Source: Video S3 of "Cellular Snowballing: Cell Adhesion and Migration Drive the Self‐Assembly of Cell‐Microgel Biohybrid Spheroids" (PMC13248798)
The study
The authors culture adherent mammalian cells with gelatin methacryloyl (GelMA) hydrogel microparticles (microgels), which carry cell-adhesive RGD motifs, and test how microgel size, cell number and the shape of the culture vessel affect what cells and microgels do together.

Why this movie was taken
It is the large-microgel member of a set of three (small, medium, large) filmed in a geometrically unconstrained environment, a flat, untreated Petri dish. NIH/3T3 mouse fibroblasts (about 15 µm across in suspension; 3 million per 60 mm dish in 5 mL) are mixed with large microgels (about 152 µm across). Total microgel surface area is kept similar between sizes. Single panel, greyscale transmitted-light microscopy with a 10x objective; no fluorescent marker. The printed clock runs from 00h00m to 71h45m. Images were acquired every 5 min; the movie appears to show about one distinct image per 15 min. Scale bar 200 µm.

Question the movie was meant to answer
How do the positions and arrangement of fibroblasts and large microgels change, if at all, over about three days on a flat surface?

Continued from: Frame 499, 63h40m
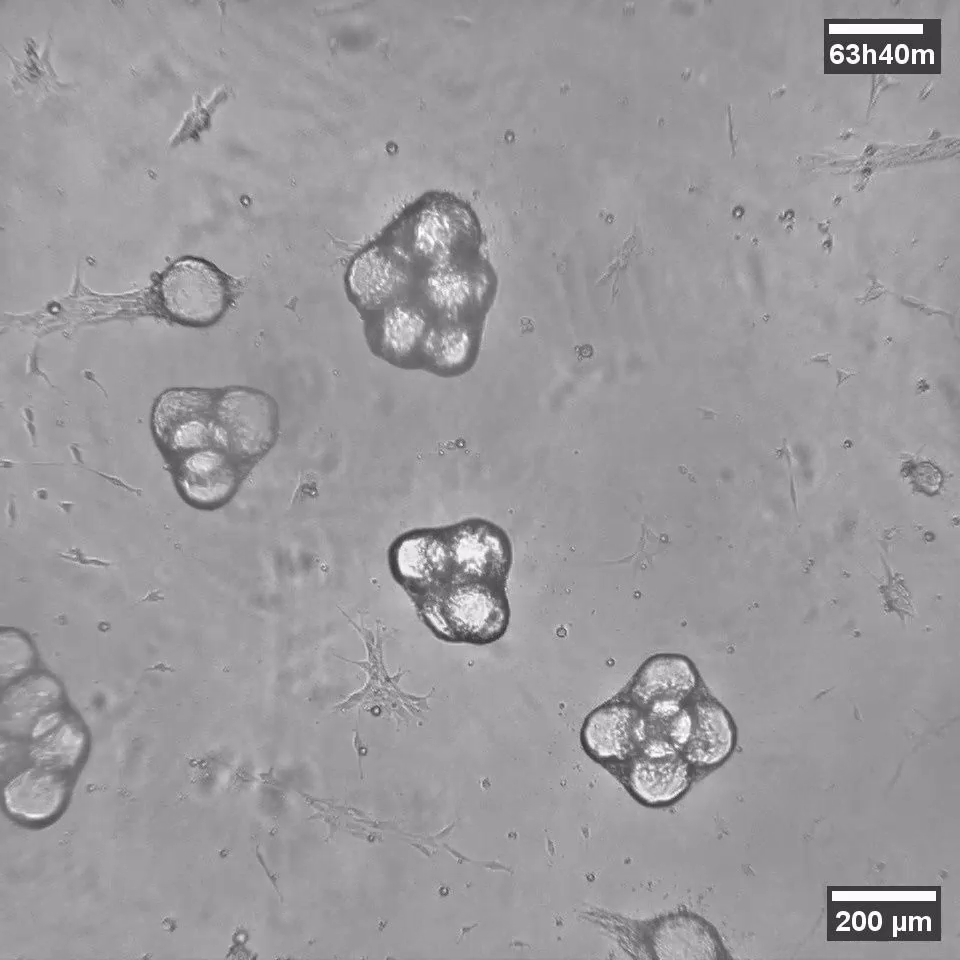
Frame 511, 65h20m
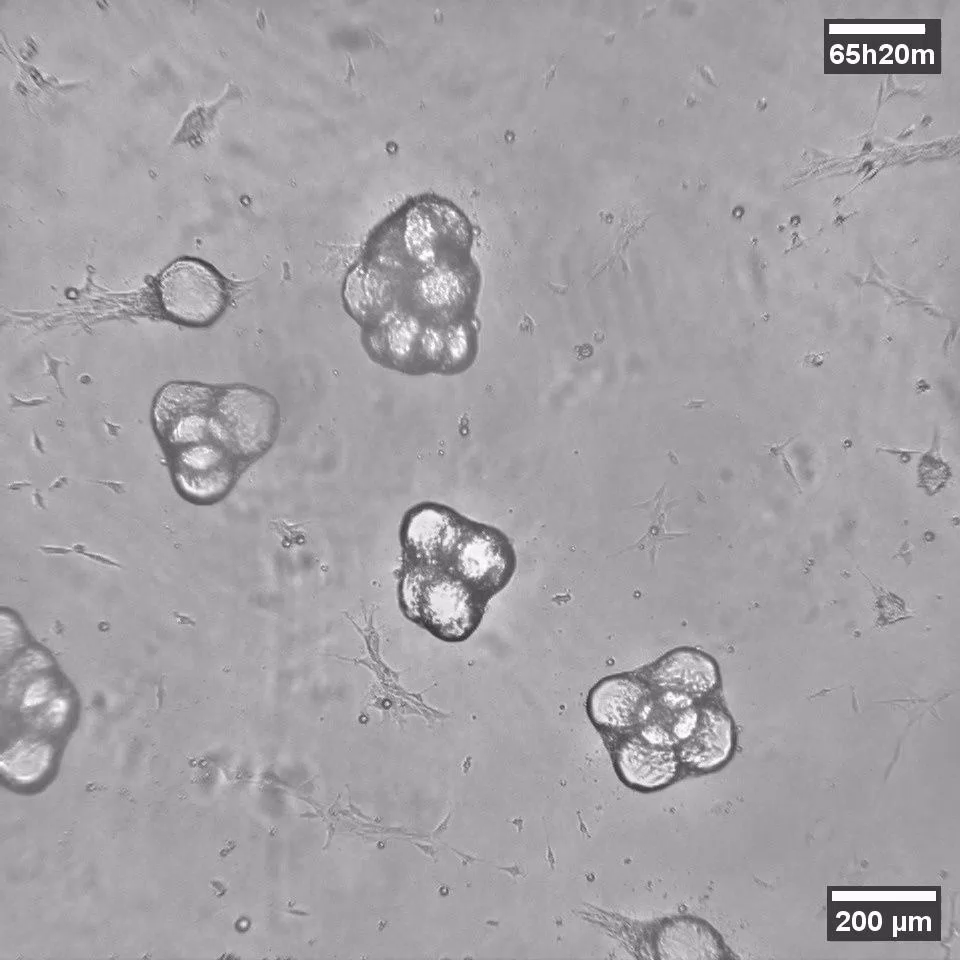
The fibroblasts keep remodelling finished assemblies, but now turn them more strongly, without gaining or losing a visible member. The central cluster rotates about 35° clockwise, mostly between 64h05 and 64h45, then nearly stops. The diamond turns about 25° the same way, also mainly by 64h45, and becomes a rounded square with its overlapping centre still held. Rim speeds of roughly 1 µm/min allow traction, probably from cells hidden underneath that grip the dish unevenly, since neither assembly has a visible tether. The matching direction and timing could reflect a shared disturbance, but the left cluster and tethered single microgels barely move.

The lower left chain's end moves about 60 µm, mostly after 64h25, again at a traction-like pace. The rosette narrows by roughly 20 µm and a further bright patch appears among its lower members, suggesting slight rolling or compaction. Processes on its upper left rim spread a little, yet still do not clearly haul it.

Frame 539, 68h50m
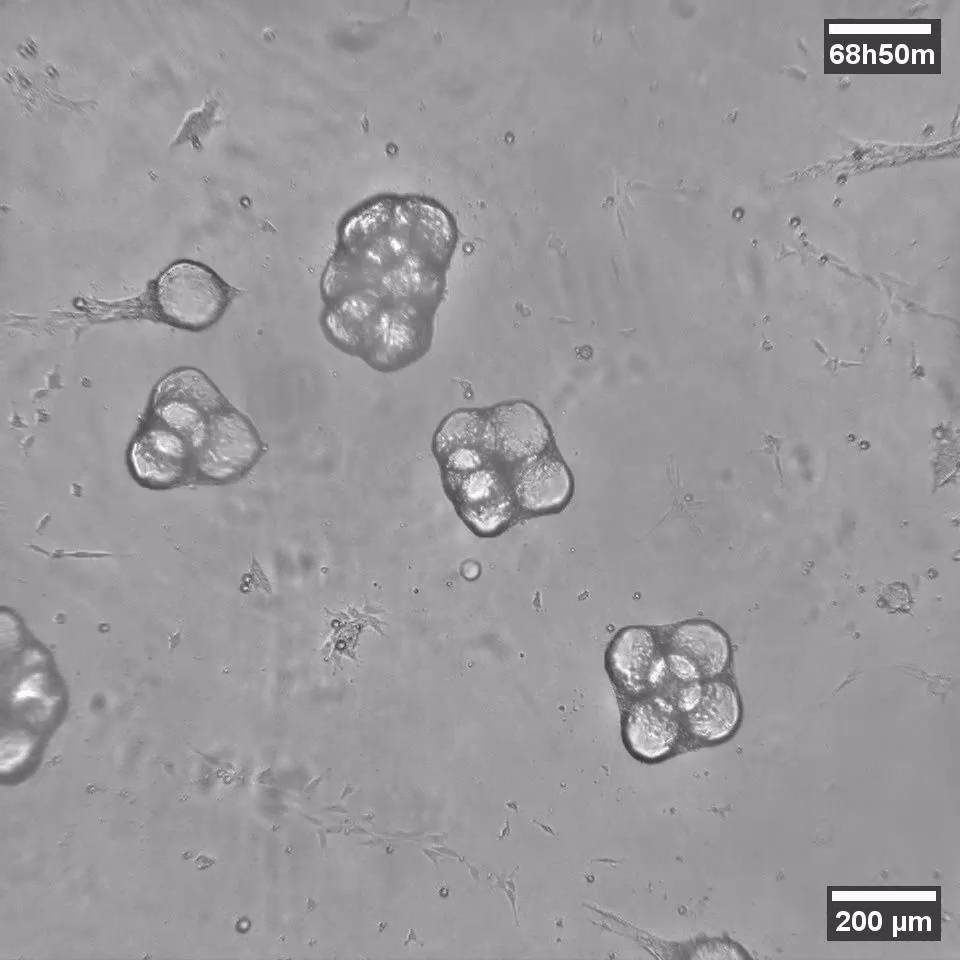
The fibroblasts keep their assemblies intact as several roll or shift, showing that mechanically coherent bodies need not be fixed to the dish. The central cluster moves about 220 µm and tips from a thick, three-lobed shape into a flatter one with four clear lobes. About half of that travel comes in one step between 67h30 and 67h45, near 7 µm/min and far too fast for crawling, so it probably rolls. A smooth sphere of roughly 40 µm is left uncovered in its wake. It lies where it was seen at the cluster's edge at 33h15, so the assembly has moved off it and has not shed a member.

In that same quarter-hour the diamond jumps about 45 µm the same way and a nearby star colony collapses into a clump, while the left cluster, the rosette and marks on the dish hardly move. A local disturbance, or cells linking these bodies out of sight, may therefore have contributed. The diamond's lobes also rock, but its stacked centre holds.

The rosette creeps about 45 µm toward its fringe, then turns and repacks. The fringe may finally be pulling, though it is indistinct by the end. The untethered left cluster turns about 40° only after 68h15. The bottom microgel moves away from its visible strand, which lengthens, suggesting an opposing pull beyond the field.

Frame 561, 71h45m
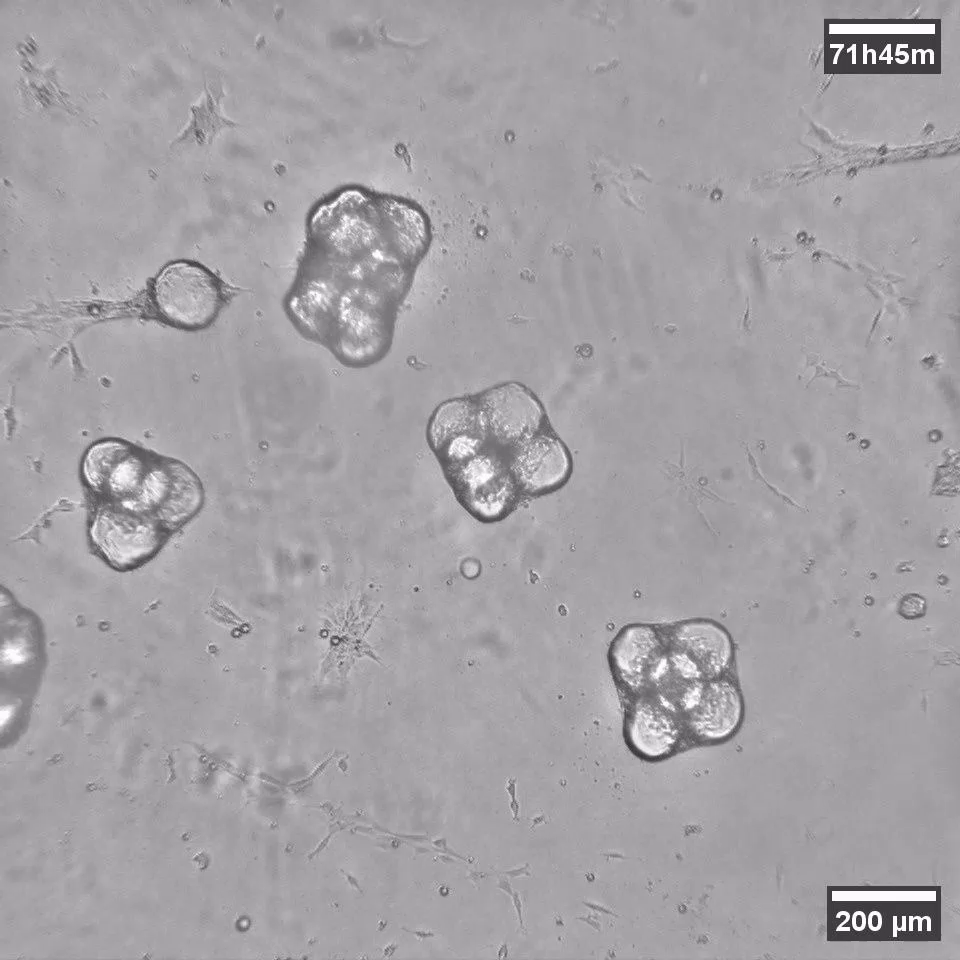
The fibroblasts end the three days with several compact, still mobile assemblies rather than one aggregate. The left cluster of four travels about 175 µm: it creeps first, then pivots about 45° between 70h15 and 70h50 and keeps turning, so its three-lobed outline goes from point-up to point-down. The members keep their arrangement, so this looks more like a turn in the plane of the dish than a roll, probably driven by uneven actomyosin pulling by cells beneath, since no tether is visible.

The rosette moves about 55 µm toward the upper left microgel, mostly by 70h15, and becomes waisted as its members repack. No bridge forms, and that microgel stays gripped by its own colony.

The bottom microgel is still at the field edge at 70h05 and has left by 70h50, stretching its trailing strand. The strand thins and breaks by 71h25, leaving a short remnant on the dish, so a stronger pull from outside probably overcame it. The central cluster creeps about 30 µm away from the small sphere, which stays put. The diamond barely changes, and the nearby star colony respreads.

Fibroblasts thus gather large microgels locally, but wide gaps and competing dish anchors probably limit further merging.

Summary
NIH/3T3 fibroblasts turn scattered microgels into compact, mobile assemblies, probably through integrin-RGD adhesion, cell-cell adhesion and actomyosin pulling; none of these molecules is labelled. At 00h00m the cells are round and the microgels bare. From about 2 h, cells settle on the microgels, which then shuffle, often too fast for crawling, so rolling is likely. By 13h40m spread cells coat most microgels and some contacts have become joints. Chance encounters supply partners, while cell strands close a gap of about 140 µm by 19h10m at a traction-like pace. By 37h05m whole groups merge into an assembly of about eight, whereas two other groups touch near 34-35 h without a visible bridge and part again. Between about 44h and 52h several opposing tethers fail, and pulled microgels or groups move toward their remaining anchors, twice with a jump as the tether lets go. After 58h55m assemblies mostly repack, turn and roll with their joints intact. The small sphere uncovered at 67h45m occupies the same place at 00h00m, so it was exposed rather than released.

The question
Yes, the arrangement changes greatly. Scattered microgels, some in touching chains, become separate, cell-bound groups of about four to eight, first as open chains and then as compact, partly stacked clusters. Compare 00h00m, 21h55m, 39h20m, 58h55m and 71h45m. Fibroblasts change from evenly spread round cells to microgel coats, webs, strands and sparse dish colonies. The groups do not fuse into one aggregate by 71h45m, and one single microgel remains held by its colony. In the study's cell-free movie of medium microgels, typical shifts are only about 3 µm over three days, which favours cells over passive drift as the driver. The movie answers the question clearly for this field, but partly for the whole dish: microgels cross the field edges, stacking hides members, and that control does not use large microgels. It cannot show size dependence alone.

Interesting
1. Five microgels fold from an arc (21h55m) into a diamond with a stacked centre (58h55m), kept as a rounded square at 71h45m. Contractile cell webs may favour rounded, three-dimensional packing, perhaps as tissue surface tension would. The folding is clear; the cause is moderately likely. Confocal actin and phospho-myosin imaging, with blebbistatin added and washed out, would test it.

2. Groups without visible tethers pause, then pivot, tip or travel faster than crawling. Uneven pulling underneath could build until they roll. Confidence is moderate to low: between 67h30m and 67h45m two assemblies and a dish colony change together while others stay still, so a local disturbance could contribute. Tracking beads on microgels and in the medium, traction imaging, and large-microgel cell-free or fixed-cell controls would separate these.

3. Dish-anchored colonies may both assist and oppose assembly: strands haul some groups together but hold single microgels back. Contrasting strand failures, with jumps near 45h and 50h but almost no movement near 61h, suggest unequal tension. Confidence is moderate. Laser-cutting strands and varying dish adhesiveness would test this.

